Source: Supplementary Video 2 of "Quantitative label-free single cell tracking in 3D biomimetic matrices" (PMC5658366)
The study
The authors develop software that detects and tracks unlabelled cells in 3D matrices from ordinary bright-field z-stacks, using each pixel's intensity profile along z, and apply it to primary human macrophages on fibrillar collagen I matrices (2 mg/ml).

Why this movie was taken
It is the example dataset, with the software's output shown without manual correction. The cells carry no dye; grey is the bright-field image. Coloured patches are overlays marking detected cells and coloured lines are computed tracks, linked by nearest neighbour; the colours do not report a molecule. Single panel, showing z position 69 of 125 (planes 5 µm apart); dark blurred objects are out of focus. Imaging began about 2 h after seeding, one stack every 10 min for 68 h in the full dataset; the printed counter gives the time step, from 1 to 400 in the usable frames. The full field is about 1200 × 900 µm; the legend mentions a 200 µm scale bar, but none is evident in the frames supplied.

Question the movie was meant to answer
How do individual macrophages move and change shape over almost three days, and how well does the automatic overlay follow them?

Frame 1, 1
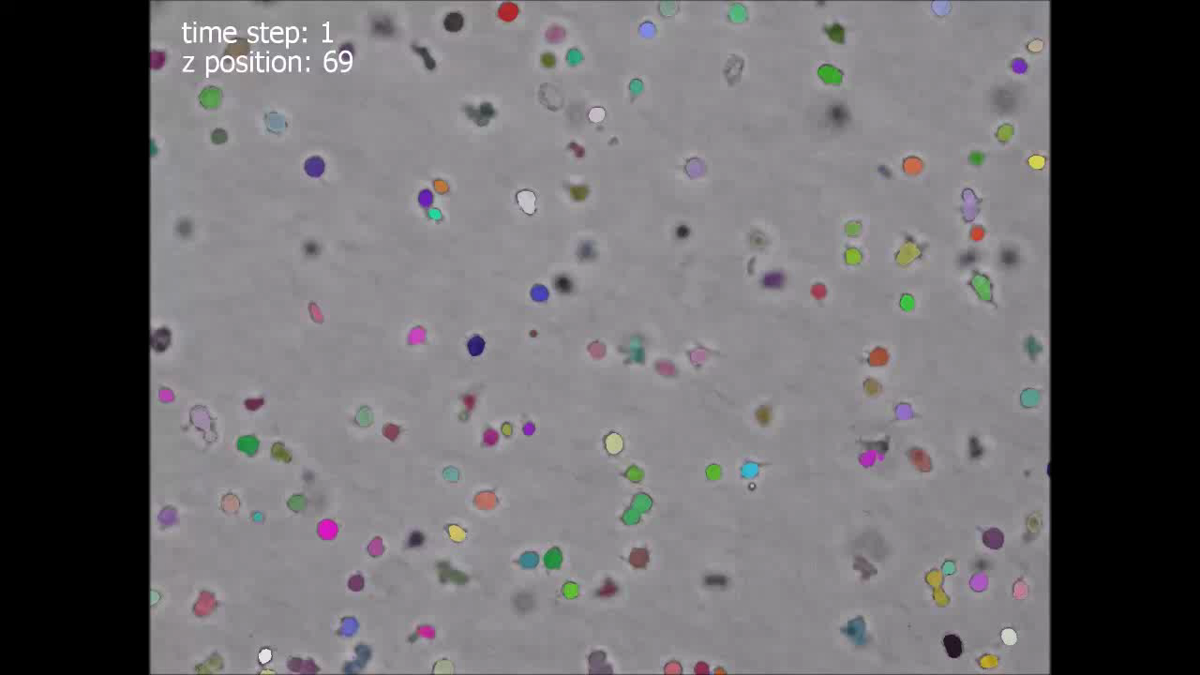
These are primary human macrophages, motile phagocytes, on a mesh of collagen I fibrils like that of loose connective tissue. A macrophage moves by polymerising actin to push out protrusions, gripping or wedging against fibrils, and contracting actomyosin to bring the body and nucleus forward. In other work, macrophages in fibrillar collagen often move in an amoeboid way, squeezing through pores with little proteolysis, whereas dense matrices favour slower, protease-dependent mesenchymal movement. The experiment asks how far each unlabelled cell moves, and how its shape changes, over almost three days.

About 2 h after seeding, most cells are still compact and round, roughly 20–25 µm across, as expected of cells that have only begun to engage the matrix. Some have already broken symmetry: several extend thin processes from a round body, and a few are elongated or irregular, so the population is uneven from the start. Many cells are sharp in this plane, probably because they still lie near the surface they were seeded on, while blurred ones sit at other depths. Most are solitary, but some touch; one abutting pair shares a single overlay patch, so contact may already hide individual identities. A single frame cannot show which cells are migrating.

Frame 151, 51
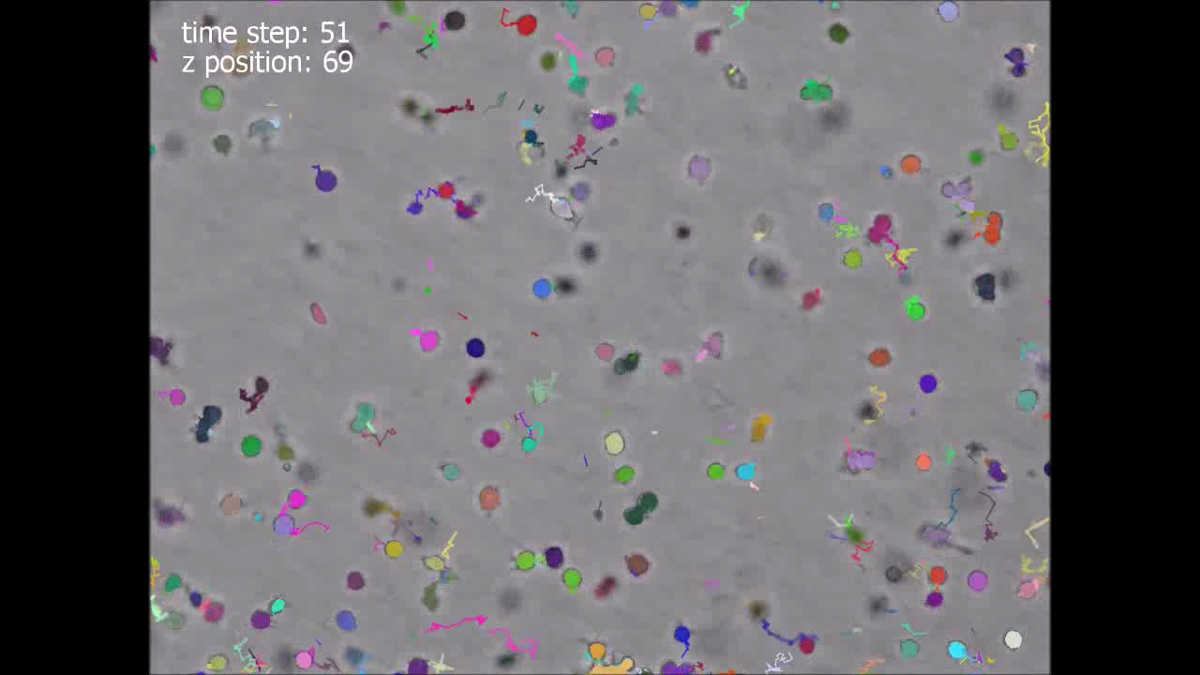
Over about 8 h the population splits into movers and non-movers. Many macrophages stay round and almost in place, so time in the matrix alone has not made them migrate; they may be weakly attached, not polarised or dying, and bright-field cannot tell which. Others leave kinked tracks, the longest about 100–150 µm end to end, or roughly 15–20 µm/h. The paths double back and share no direction, which argues against bulk drift and fits repeated repolarisation, probably as protrusions probe different pores. Round and irregular movers coexist, and one now trails a long tail, suggesting that its rear is slow to detach.

Movement is also vertical: one cell creeps about 30 µm and then blurs as it leaves this plane. Some contacts are brief, with a row of touching cells later separating into distinct round bodies. Touching cells also merge and change overlay colour, so broken tracks there reflect lost identity, not cells stopping.

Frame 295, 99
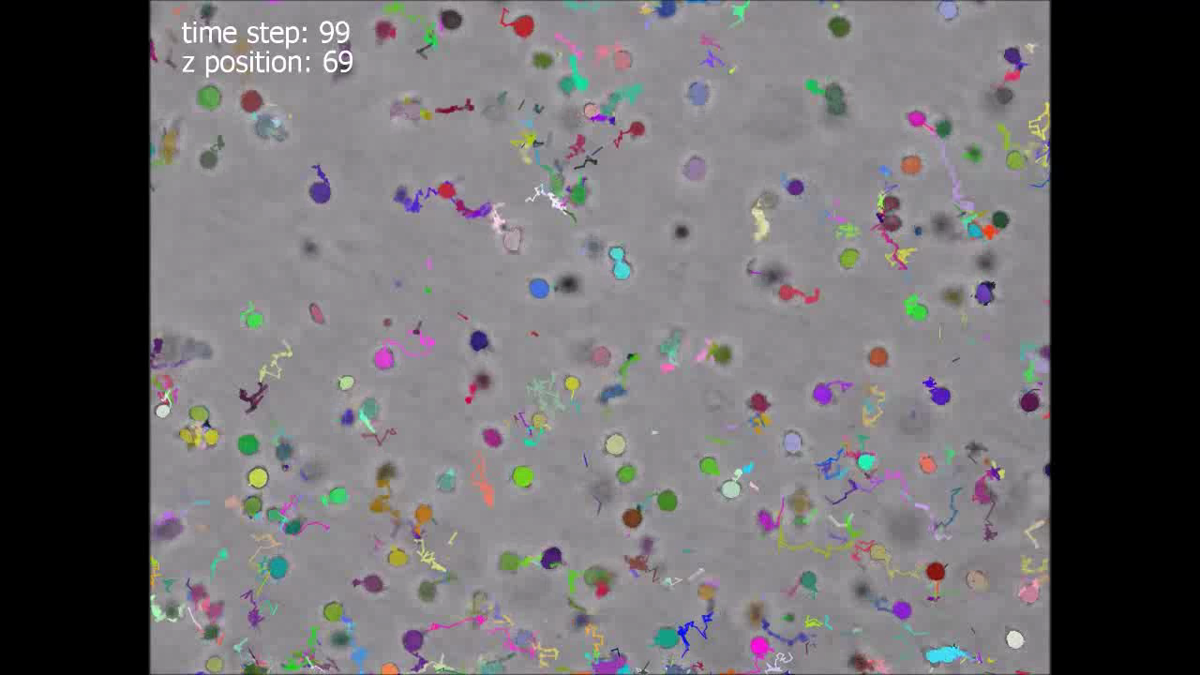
Migration is becoming intermittent. One round macrophage barely moves for about 2.5 h, then shifts roughly 50 µm within about 80 min before nearly stopping, as if it had repolarised and found a passable pore; a transient traction or protrusion state would look the same. Shape does not predict movement here: an elongated cell stays almost fixed throughout, while round cells wander, consistent with low-adhesion amoeboid movement but not proof of it.

Contact can also last. A small clump stays together for all 8 h, ending as about three round bodies, so touching does not always lead to quick separation. More cells come into focus, more likely through vertical movement than division, since mature primary macrophages divide little.

Another cell wanders and doubles back, and its path probably continues under three overlay colours. Such broken tracks understate how far cells travel, while the longest ones, in crowded areas, may join different cells.

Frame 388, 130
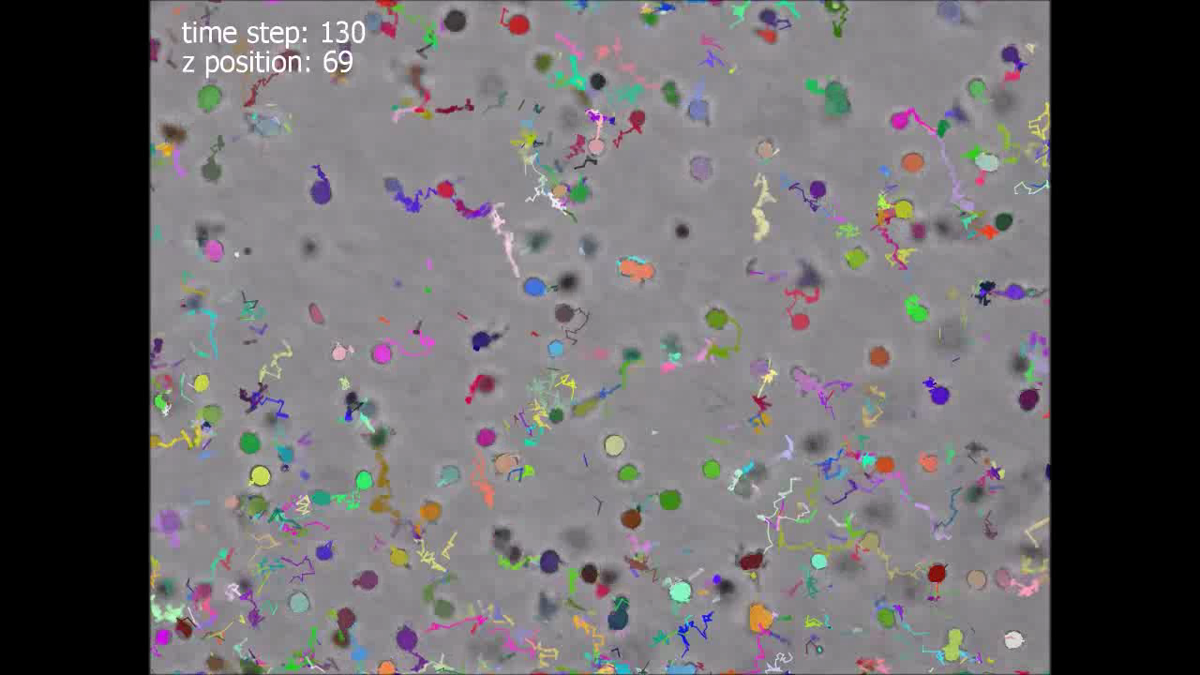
Locomotion and shape now look linked within single macrophages. One cell near mid-field barely shifts for about 3.5 h, then stretches along its direction of travel and moves roughly 30–35 µm within about 50 min, as if a front had gripped fibrils while the rear lagged; two overlay colour changes break its track there. Another comes into focus, lengthens while turning, then rounds up and nearly stops after a hooked path about 45 µm end to end. So the earlier note's claim that shape does not predict movement needs qualifying: shape at one moment is a poor predictor, but elongation can accompany a migration bout. It is not sufficient, since the long-static elongated cell still has not moved.

Several round neighbours stay in place throughout, which argues against gel drift. One touching pair shifts about 20–25 µm yet remains joined for 5 h, suggesting lasting adhesion or entanglement, although an unfinished division cannot be excluded.

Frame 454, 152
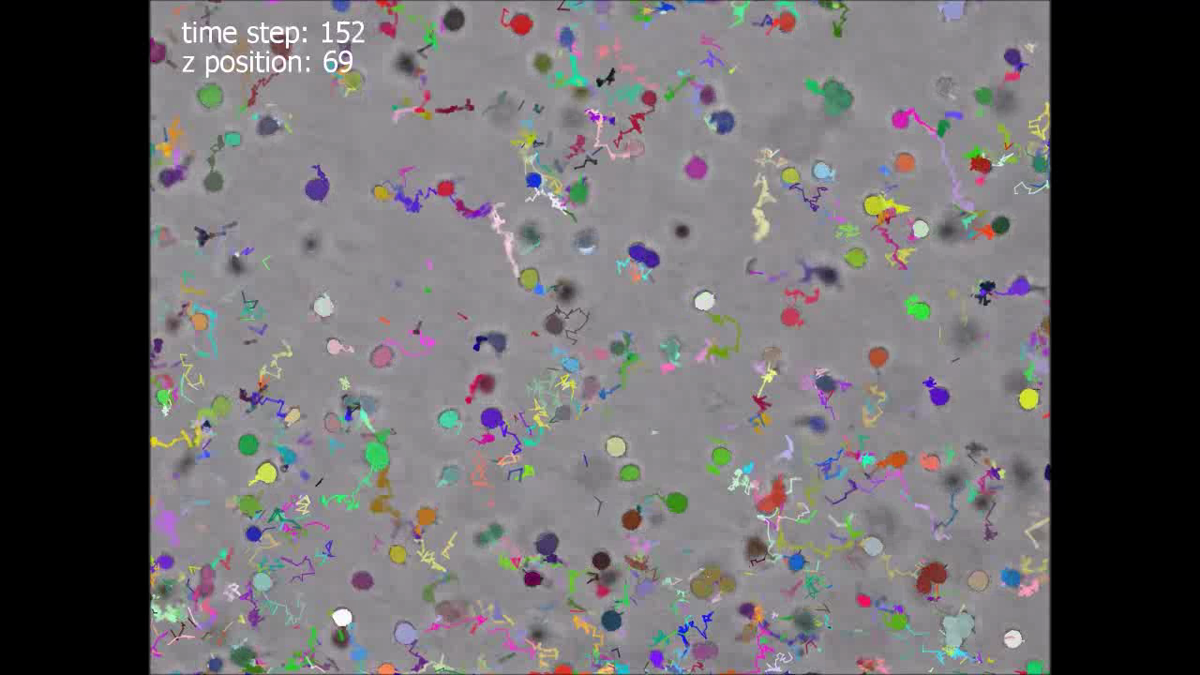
The macrophages keep alternating between pauses and bouts, and one makes a fast run onto a stationary body. At far left, a round cell enters the field, lingers, then covers roughly 100 µm in 30 min and lands on the elongated body that had not moved since the start. From then on one larger, round cell is seen there, staying within about 20 µm. Macrophages are known to follow find-me signals to dying cells and engulf them (PMC7137555), so it may be phagocytosing a dead cell; overlap in depth would look the same so far. The newcomer takes over the elongated body's label, so its run is lost from that track.

Elsewhere, one round cell near mid-field sits still for about an hour, shifts roughly 25 µm over the next 80 min, then nearly stops. Another advances about 60 µm over 3.7 h while staying round, so elongation is not required for a bout. Round neighbours hold position, so the movers are presumably locomoting through a stable gel.

Contacts differ in how long they last. A row of touching cells near the lower centre breaks up within about 40 min, whereas the mid-field pair pivots, shifts about 20 µm and stays joined. Near the lower edge, a neighbour arrives beside one cell and the resulting lobed clump persists for over 2 h, so it need not come from division.

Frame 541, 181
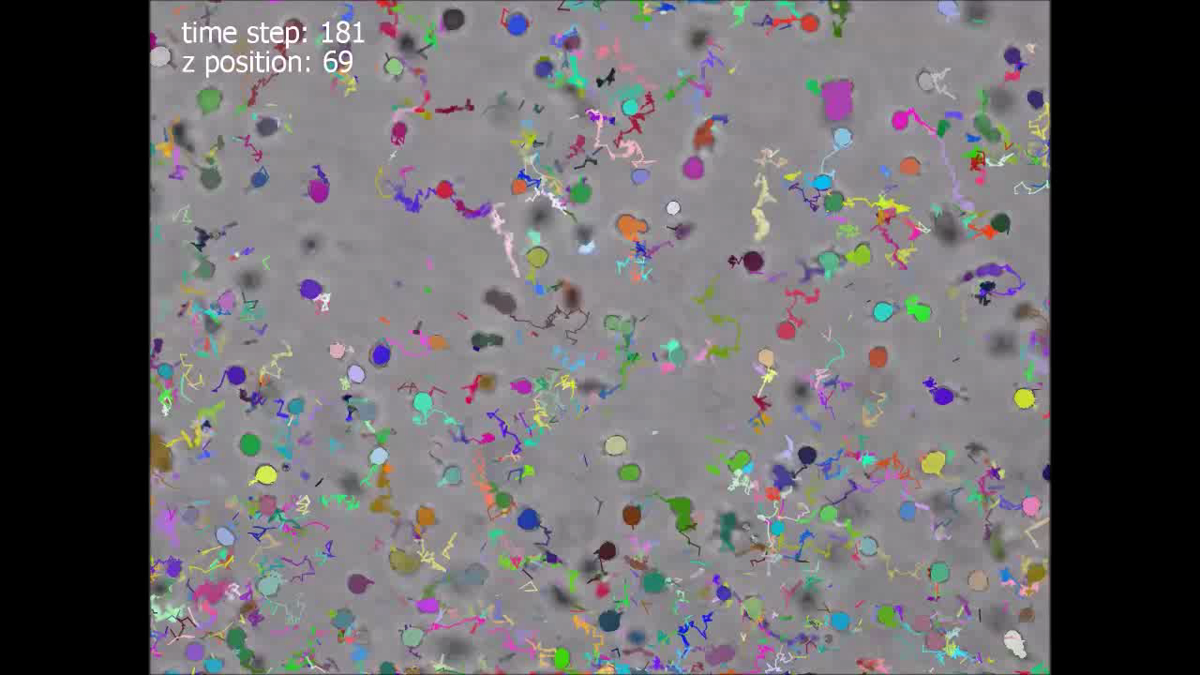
Pauses still give way to bouts, and one bout becomes the longest run so far in this region. One round macrophage right of mid-field barely shifts for about 1.7 h, then travels roughly 95 µm in under 2 h. It continues on a curved path to end about 120 µm from its start after 3.2 h, still roughly round. It passes a neighbour that stays put, so the gel is not carrying it, and repeated colour changes split this one bout among many tracks. Left of mid-field, another sits almost still before moving about 60 µm over 3 h and ends elongated, though slightly defocused.

At far left, the round cell that covered the elongated body wanders around the site, then settles about 30 µm away. Nothing elongated is left behind, which strengthens engulfment over chance overlap, though the body could also have been dislodged.

Contacts change their members. A blurred body leaves the mid-field pair and reaches a neighbour tens of micrometres away, but the patch left behind is still two-lobed, so the leaver may have been a visitor and the pair may still be joined. The upper-right clump keeps about three lobes, the lowest of which blurs as it changes depth; its final rectangular overlay is a segmentation error, not a cell shape.

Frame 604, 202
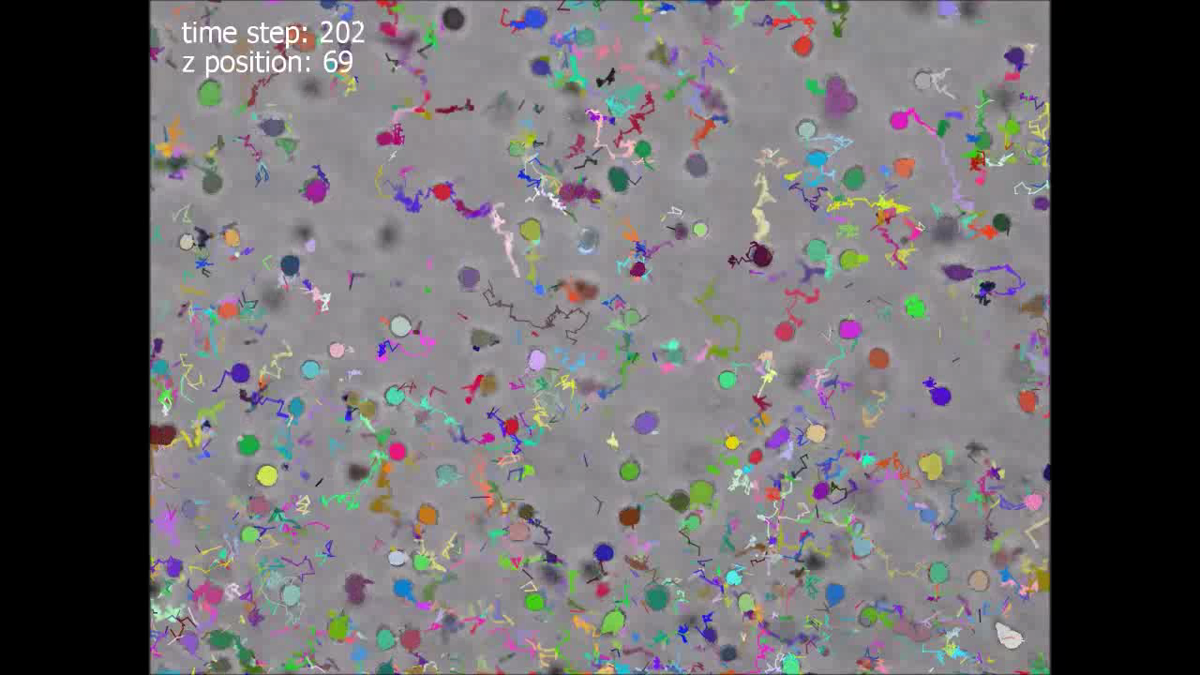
The macrophages still move in short bursts. One round cell near mid-field stays almost still for nearly 2 h, jumps about 30 µm within 30 min, then creeps further, for a net shift of about 50 µm. The round neighbour just beside it stays put, which argues for active locomotion rather than gel drift. Sudden release of a held rear, or passage through a tight pore, could produce such a step. Its overlay colour changes at the jump despite its relative isolation, suggesting that the software loses fast phases and so understates peak speed.

Lower right of it, a defocused cell with branched processes retracts them, rounds up in focus within about 2 h, and then moves against a neighbouring pair. It has probably withdrawn its protrusions while changing depth. That pair was covered by one tailed patch earlier, so the apparent tail may have been the second cell.

The upper-right clump persists as several round lobes, with the rectangular overlay gone, supporting lasting contact and the segmentation-error reading.

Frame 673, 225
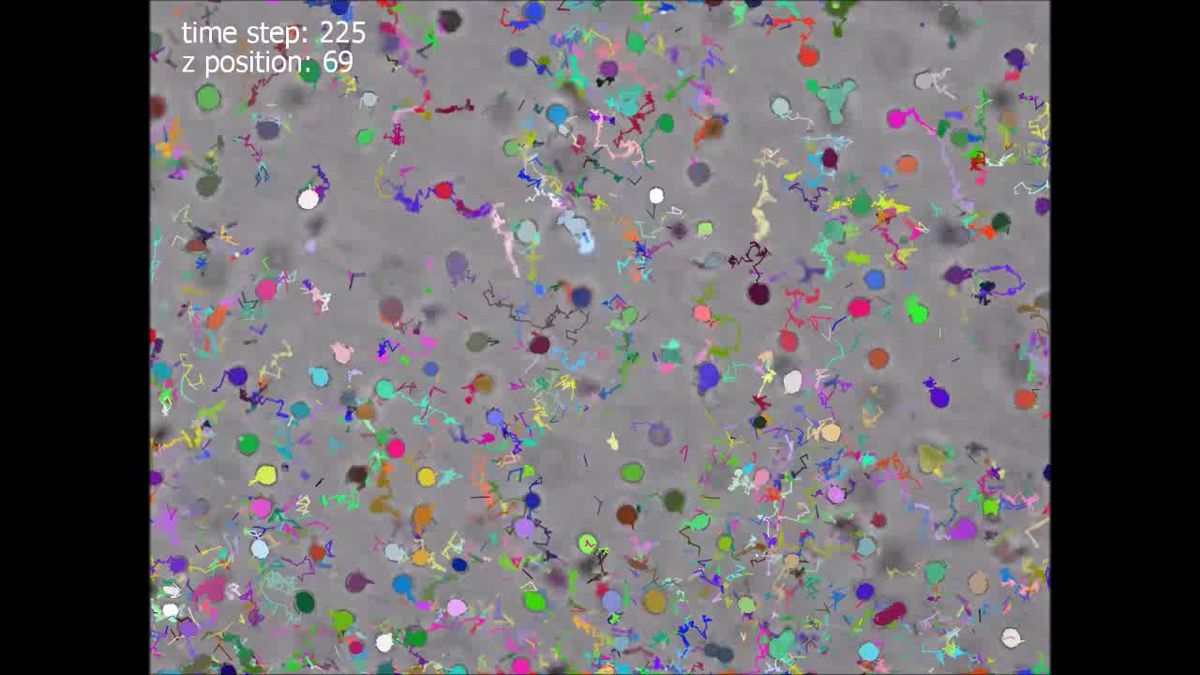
The macrophages still alternate long pauses with short bouts, and a bout need not break a track. One round cell right of mid-field hovers for about 2.5 h, then moves most of a 50 µm net shift in roughly 40 min, still round and keeping one overlay colour; this tempers the earlier suggestion that the software loses fast phases. Below and right of it, probably one cell shuttles tens of micrometres out and back beside a static neighbour, recoloured repeatedly, so sustained speed or reversal may defeat the linking more than a single step does.

Apparent shape change can also come from neighbours. Farther right and lower, a rounded cell looks repeatedly blurred, enlarged and angular without moving. A dark defocused body appears beside it several times, merges with its outline and separates again, so a mobile cell passing at another depth explains the changes better than protrusion by the static one.

Contacts again differ: the upper-right clump persists but rearranges from a row into three arms, whereas a lobed group at lower right lasts about 2 h, then leaves one round cell in place, favouring transient neighbours over division.

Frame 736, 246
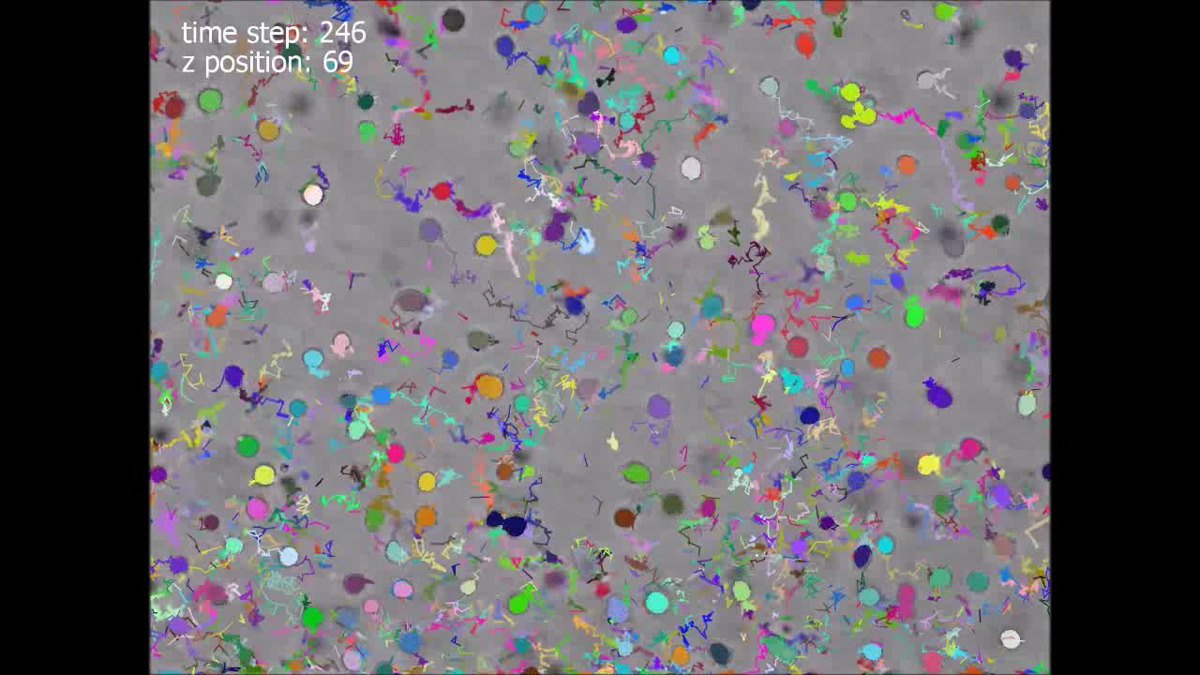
The macrophages still migrate in separate bouts, and close passes keep changing apparent shapes. The blurred, angular cell at lower right becomes two-lobed within about 70 min, then resolves into a nearly stationary round cell and a neighbour that ends in focus about 60 µm away, as expected if two cells had overlapped at different depths.

Left of mid-field, two round cells each move about 55–60 µm in different ways: one creeps in small steps over most of the interval and keeps its overlay colour, whereas the other holds for about 1.5 h, moves within little more than an hour and is relabelled. Other round cells hold position, so the gel is not carrying them. Right of mid-field, a round cell creeps for over 2 h until a neighbour reaches it. The two touch, turn about each other and separate within about 40 min, and the long patch seen meanwhile is the pair, not one stretched cell. Which body is which afterwards is uncertain.

The upper-right clump becomes less compact and recruits: a round cell that had been stationary beside it shifts about 20 µm toward it within 30 min and ends inside the same patch, linked by narrow bridges. Clump membership can therefore change while the contact persists.

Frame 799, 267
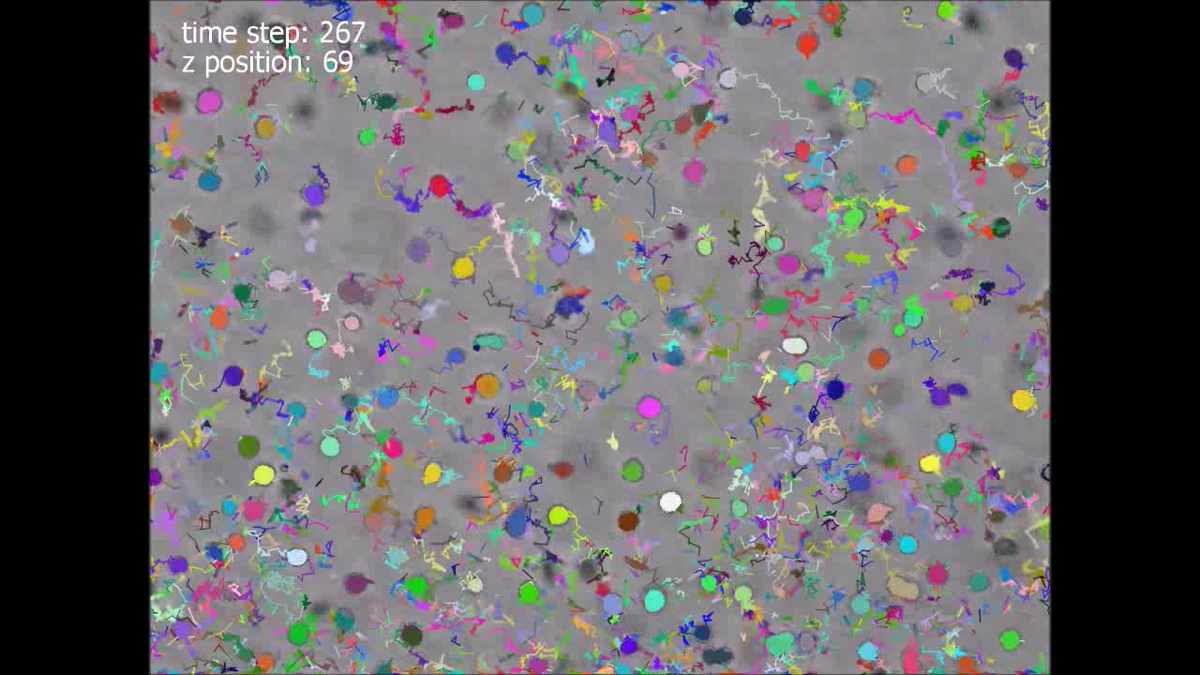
The macrophages continue to pause and step, and the long-lived upper-right clump now loosens. It runs as one elongated patch for much of the interval, then ends as two separately labelled round cells about 40 µm apart, centre to centre. The lower one may be the neighbour that joined late. Its contacts were therefore durable but probably reversible; the other lobes cannot be followed and may have left the focal plane.

Right of mid-field, one round cell hovers for about 1.7 h, shifts roughly 35 µm within 40 min and almost stops. Left of mid-field, another moves about 40 µm in an hour, then holds position. Both stay roughly round and keep their overlay colours apart from one brief flicker, while static neighbours again argue against gel drift.

Near the first mover, a round cell becomes a lobed patch and then two bodies, more likely an arriving neighbour than division. Just above it, another cell's patch briefly enlarges and changes colour before its original colour returns, so a brief merger need not permanently erase identity, as earlier notes implied.

